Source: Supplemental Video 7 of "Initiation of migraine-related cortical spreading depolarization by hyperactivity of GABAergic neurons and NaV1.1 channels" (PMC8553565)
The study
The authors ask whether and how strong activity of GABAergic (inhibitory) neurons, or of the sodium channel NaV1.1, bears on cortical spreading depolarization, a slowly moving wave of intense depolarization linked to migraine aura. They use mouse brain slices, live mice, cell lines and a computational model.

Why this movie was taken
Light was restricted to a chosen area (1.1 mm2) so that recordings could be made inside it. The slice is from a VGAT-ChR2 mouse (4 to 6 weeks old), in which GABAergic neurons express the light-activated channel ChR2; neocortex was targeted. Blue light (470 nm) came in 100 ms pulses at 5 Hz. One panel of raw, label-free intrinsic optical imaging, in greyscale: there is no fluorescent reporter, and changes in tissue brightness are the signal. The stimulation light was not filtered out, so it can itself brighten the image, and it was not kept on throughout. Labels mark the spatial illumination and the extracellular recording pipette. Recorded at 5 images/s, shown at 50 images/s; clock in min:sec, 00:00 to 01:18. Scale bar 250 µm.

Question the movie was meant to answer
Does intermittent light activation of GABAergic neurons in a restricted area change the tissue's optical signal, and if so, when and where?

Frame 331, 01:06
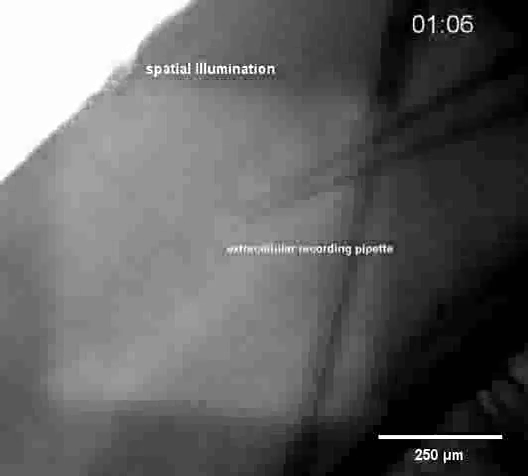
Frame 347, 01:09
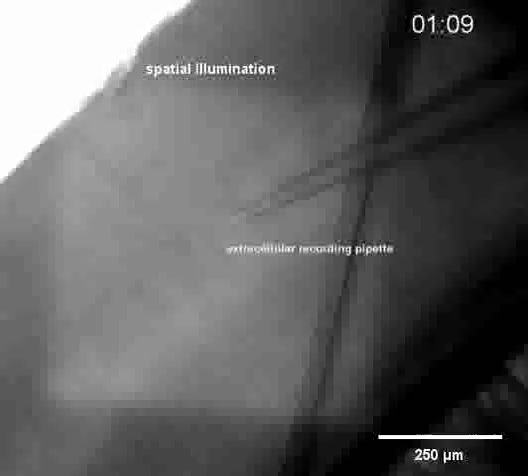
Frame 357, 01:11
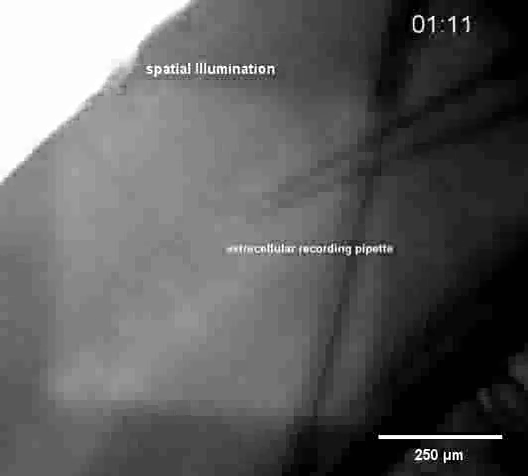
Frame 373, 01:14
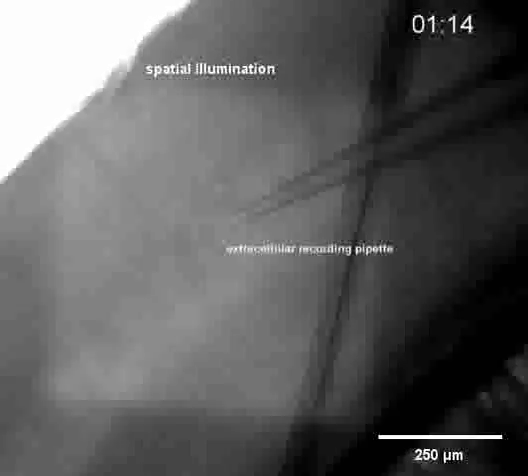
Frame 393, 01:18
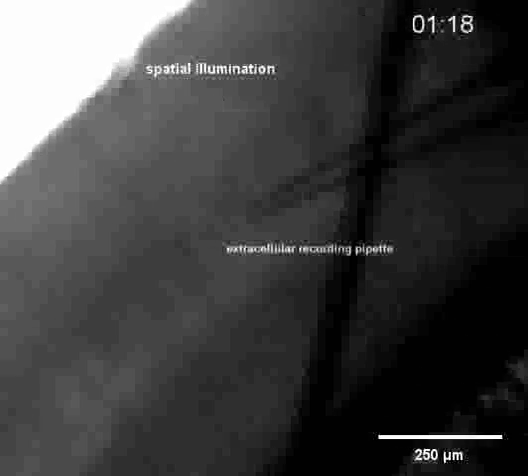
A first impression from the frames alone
Once started, the change spreads by itself into unlit cortex after the light stops. The notes put the last light at 01:18 and a ring expanding in darkness until 01:40, crossing the patch borders. The contact sheets stop at frame 393, so I take this from the notes. Interneurons outside the patch are not driven directly after the light stops, so local cells must carry the wave, as expected for spreading depolarization. The light seems to end about a second after the crescent is clear, so the movie cannot say how early the tissue was committed.

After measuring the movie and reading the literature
Brain wave keeps spreading after light stops
In one slice of mouse cortex, flashes of light on a square patch set off a slow wave that kept spreading for more than 20 seconds after the light stopped, past the patch's edges, as spreading depolarization is known to do.

Three tests cannot be run on this movie: it has no electrical trace, no ChR2-negative control and only one light-off time. What follows is therefore one wave in one slice, seen optically.

The first reader had stills up to frame 393 and took the rest from notes; the pixels bear the notes out. The stimulation light is last seen in frames 390-391, about 1:17.5, and all later frames to 1:40 are dark, whereas earlier dark gaps lasted four to six frames. The blinking probably reflects aliasing of a 5 Hz train by a 5 images/s camera, so the stop is known to about a second.

In the dark frames the cortex is flat until a faint brightening near frames 378-380, plain by 386-389, so the wave had begun about 2.5 s before the light ended. A closed ring then grows round a darker core. Along 19 usable rays the tissue just outside the patch brightened and stayed bright in 16; the other three cross the pipette and thread or rise weakly. The front left the patch on the right, left and lower sides about 5 to 17 s after the last light. At the upper border it was already arriving as the light stopped, so only part of the boundary was crossed wholly in darkness. Raised pixels well outside the patch climbed from at most 7.5% before the wave to 80%. The white bath is saturated and so a poor control, but lower-left cortex stays flat until the front arrives, which argues against lamp or exposure changes.

Video 6, with continuous patch light, repeats it: 0.3% of far-outside pixels in the first dark frame, 59% fourteen frames later. No other opened movie has a visible patch border.

A self-sustaining spreading depolarization fits best. Scattered light means 'unlit' is not absolute: outside brightness rose by 16-26% of the patch value. But the paper found no early potassium rise outside the zone, followed by the usual surge and negative field shift (Fig S6), and no wave in ChR2-negative controls under wide light. Which cells carry the wave is not shown here.

Whether speed changes at the border stays open: 5 of 7 rays were slower outside here, while Video 6 split 2 to 2.

None of this is new. The legends say light was stopped at CSD initiation, and the text and Fig S6 describe propagation outside the initiation site. By its scale bar the patch is about 0.44 mm2, not 1.1 mm2, so absolute speeds could be up to about 1.6-fold too low.

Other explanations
1. Residual light or glare: about 1%. The patch is fixed and square; the signal is a moving ring in dark frames.
2. Stray light primed the surround, so 'unlit' is not strictly unlit: about 15% as a contributor. Outside brightness in lit frames rises by 16-26% of the patch value, which includes camera glare. Against it as the main cause: outside K+ stayed near 3.5 mM after 5 s of light (Fig S6C), and arrival follows distance.
3. Passive spread of K+ from the patch: about 3%. To the lower left the rise outside is as large as inside (11.4 v 9.5 at 135 degrees, 14.4 v 12.5 at 150); but it is smaller at 165 (13.0 v 15.5) and 225 (8.6 v 10.5).
4. Lamp, focus or drift: under 1%. Lower-left cortex is flat until the front arrives.

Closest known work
PMC8553565 (source, opened): nearest, the same result with K+ and field recordings outside the lit zone. Left as new: only the frame-by-frame timing in this one movie.
PMC12136302 (opened): same mouse line; KCl-induced CSD, light on GABAergic neurons leaves speed unchanged (2.31 v 2.22 mm/min) unless GABA-A receptors are blocked. Differs: KCl trigger; no patch border in the passages read.
PMC7393358 (opened): in vivo, 10 s of light at a spot, light off, CSD crosses the field. Differs: in vivo, blood-flow imaging.
PMC10408042 (opened): CSD in slices as self-sustaining and all-or-none past a KCl threshold. Differs: no light.
PMC4182039 (opened): ChR2 in astrocytes triggers CSD. Differs: cell type.

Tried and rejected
Speed change at the border: undecided. Main movie, inside v outside in mm/min: 90 deg 1.62 v 1.19; 105, 1.29 v 1.61; 120, 1.50 v 2.01; 135, 2.02 v 1.84; 150, 2.29 v 2.04; 165, 2.45 v 1.79; 225, 2.75 v 0.84 (near the pia). Video 6: 2.37 v 2.07, 2.17 v 2.53, 1.88 v 2.17, 2.96 v 1.78. My first draft said there was no sign of an effect; that was too strong. The fall in lit-patch brightness from 172 to 128 grey levels over about 55-75 s was checked as an early signal: dark frames stay at 55-56 and the change is largely patch-wide, so light or camera timing is more likely than tissue. A point of no return cannot be tested with one light-off time.

